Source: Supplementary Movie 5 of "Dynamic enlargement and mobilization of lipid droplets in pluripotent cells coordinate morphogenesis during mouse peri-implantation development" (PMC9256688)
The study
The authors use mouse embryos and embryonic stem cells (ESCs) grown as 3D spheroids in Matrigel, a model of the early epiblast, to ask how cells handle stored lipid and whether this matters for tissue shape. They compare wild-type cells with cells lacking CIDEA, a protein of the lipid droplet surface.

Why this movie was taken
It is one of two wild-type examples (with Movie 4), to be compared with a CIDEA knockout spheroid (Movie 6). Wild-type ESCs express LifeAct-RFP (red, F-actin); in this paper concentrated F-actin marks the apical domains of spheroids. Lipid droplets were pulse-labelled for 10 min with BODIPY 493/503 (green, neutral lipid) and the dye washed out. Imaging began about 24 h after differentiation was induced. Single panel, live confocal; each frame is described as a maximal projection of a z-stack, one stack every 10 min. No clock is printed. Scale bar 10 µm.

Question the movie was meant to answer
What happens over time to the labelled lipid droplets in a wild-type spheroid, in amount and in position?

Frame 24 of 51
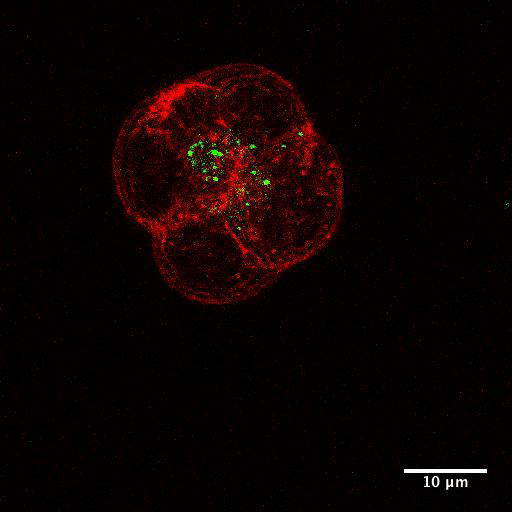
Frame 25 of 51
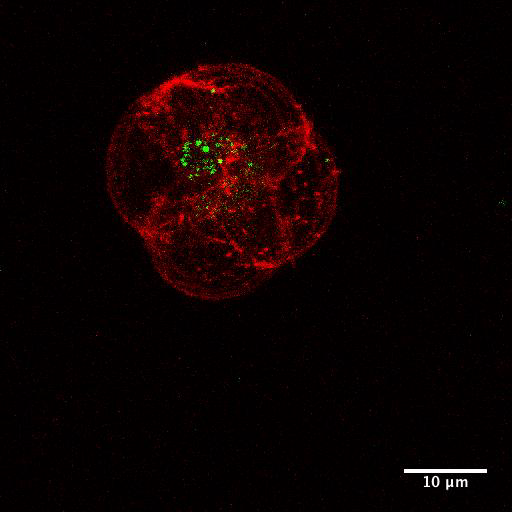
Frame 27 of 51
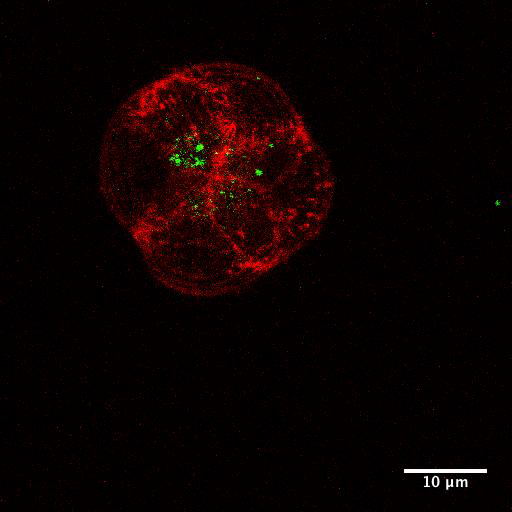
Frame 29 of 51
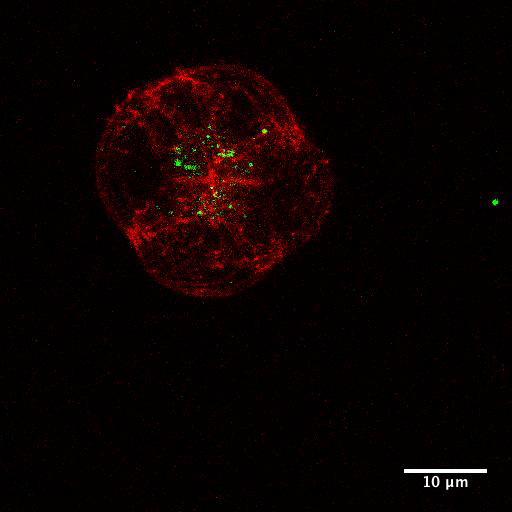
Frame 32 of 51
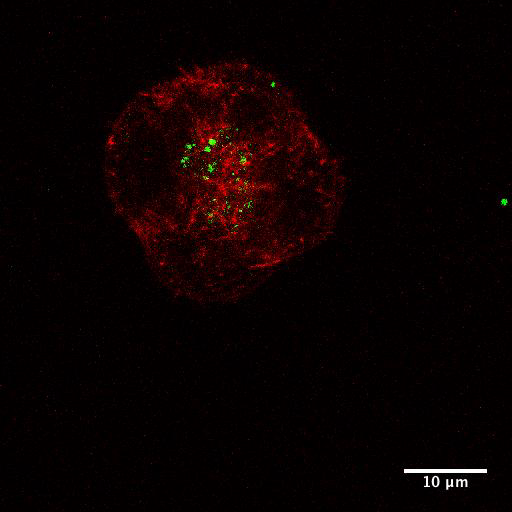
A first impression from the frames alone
Droplets repeatedly encircle an unlabelled area about 4 µm wide, and the ring becomes stable late. Seen: the left-hand droplets form a ring or arc around a BODIPY-poor, LifeAct-poor area in many frames from 23 on (clear at 25, 28, 31, 32, 38 and 42), and keep almost the same ring from 46 to 51. A return to the same geometry after disruption suggests an object inside. Established: in polarising epiblast the Golgi and centrosome become subapical, and apical vesicles gather near the future lumen. Inference: the droplets may be held off by a Golgi-centrosome zone, a large endolysosome or an apical-cargo vacuole, so this may be an organised subapical compartment rather than a simple cluster. The area lacks an F-actin outline, which argues against an open lumen. The 2D projection and uncertain cell ownership are the main weaknesses.

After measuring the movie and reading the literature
A late, loose ring of fat droplets
In one cell of one ball of mouse stem cells, about ten fat droplets near the future cavity at times look like a loose ring around a gap of roughly 2 µm, but this flattened movie cannot tell the ring from droplets scattered by chance, and nothing in it shows what, if anything, fills the gap.

The tests that would decide this, a z-stack and an organelle marker, cannot be run on a flattened movie, and the chance tests that could be run did not support an object. The claim rests on one droplet cluster in one cell of one spheroid.

Rings can be seen by eye at 24-25, 28, 31, 35-38, 42 and 46-51. Four micrometres is about the width from droplet to droplet; the empty middle is nearer 2 µm. Counted, the middle has no detected droplet in 10 of 29 frames from 23 on, against 0 of 7 just before; the other 19 have one or two.

With all frames used, the share of droplet signal in the middle falls from about 0.10-0.13 to 0.04-0.07. Simulated flat rings give about 0.01, shells 0.09-0.10, discs and balls 0.12-0.15. But successive frames resemble each other, and in every third frame early and late values are alike (0.095 against 0.080-0.104). No frame of 36 has an unusually large gap, and re-detected random discs, balls and shells all overlap the data after frame 23.

Whether droplets return to one geometry is mixed. The gaps of 23-31 and 46-51 lie two pixels apart, and that of 32-40 stays dark to the end; yet the 23-31 point is filled in 41-45, and relative to the cluster the early gap is lost.

The late steadiness is real but not confined to the ring: correlation between successive frames rises from 0.58 to 0.89 in the cluster, 0.51 to 0.82 in the right-hand droplets and 0.70 to 0.91 in central F-actin. Against a purely general slowing, the cluster steadies earlier than the right-hand droplets, and the lower cell changes little. Why it slows is untested.

The gap is LifeAct-poor against both sides in 10 of 29 frames. No F-actin rim is seen, which argues against an open lumen.

The other movies cannot decide: two spheroids have too few droplets, and flat ESCs show compact clusters by eye. The paper reports droplets, Golgi, lysosomes and mitochondria gathering below the apical domain, and large lysosomal or LC3 bodies beside droplets; Golgi repositioning was known earlier. I found no ring described.

My judgement: the subapical cluster is real and known. Its ring form is most likely (about 55%) chance and packing seen in projection. A Golgi-centrosome zone is the most plausible filler if one exists, but nothing here marks it. The authors' 1 µm z-stacks could show whether droplets form a shell.

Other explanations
All untested for identity. (1) A real excluding zone such as the Golgi-centrosome, about 25%. For: shell-like occupancy fits at least as well as a ball; Supp Fig 6d shows GM130 patches beside the apical centre in 24 h WT spheroids; gap near the same place in 23-31 and 46-51 and kept from 32 to 51. Against: that place is filled in 41-45; no marker in the movie. (2) A large autophagosome or lysosome, about 8%. For: Fig 5c, a large LysoTracker body with a droplet beside it; Supp Fig 8a(ii), an LC3 patch engulfing droplets. Against: the Fig 5c body looks partly BODIPY-positive, unlike the gap; bright green area rises late. (3) Apical-cargo vacuole or open lumen, about 4%. Against a lumen: no F-actin rim seen. (4) Nucleus or nuclear lobe, about 5%. Against: a 2 µm gap is far too small for a whole nucleus.

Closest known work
Nearest paper opened: PMC9256688 (source, passages): same movie; reports subapical droplets, Golgi and lysosomes, and droplet-lysosome/LC3 contact. Left over: only the ring-like look of one cluster, not shown to differ from chance. PMC3991392 (opened, passages): Golgi becomes subapical as epiblast polarises; same place, but Golgi rather than droplets in the passages read. PMC6374470 (opened, passages): perinuclear lysosomes linked to droplet turnover in HeLa; no ring in passages read. Not opened: PMC11067037 (PNPLA3-I148M and droplet-Golgi dynamics), PMC11764314 and PMC8908909 (reviews of microlipophagy and droplet contacts).

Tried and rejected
Largest empty circle against hull-fixed random droplets: 0 of 36 below 0.05, but conservative. Ten-sector ring score: rejected as a test, because synthetic random-angle rings often did not outscore discs. Half-RMS occupancy: separates a flat ring (about 0.01) from discs and balls, but a shell from a ball only weakly; its before/after contrast did not survive every-third-frame sampling. My first statements that the early gap is simply a different gap, and that everything becomes still together, were too strong and are corrected here. No identical successive frames; drift removed by outline centroid. LifeAct mean falls from about 54 to 30, so red was compared within frames only. Depth cannot be recovered.

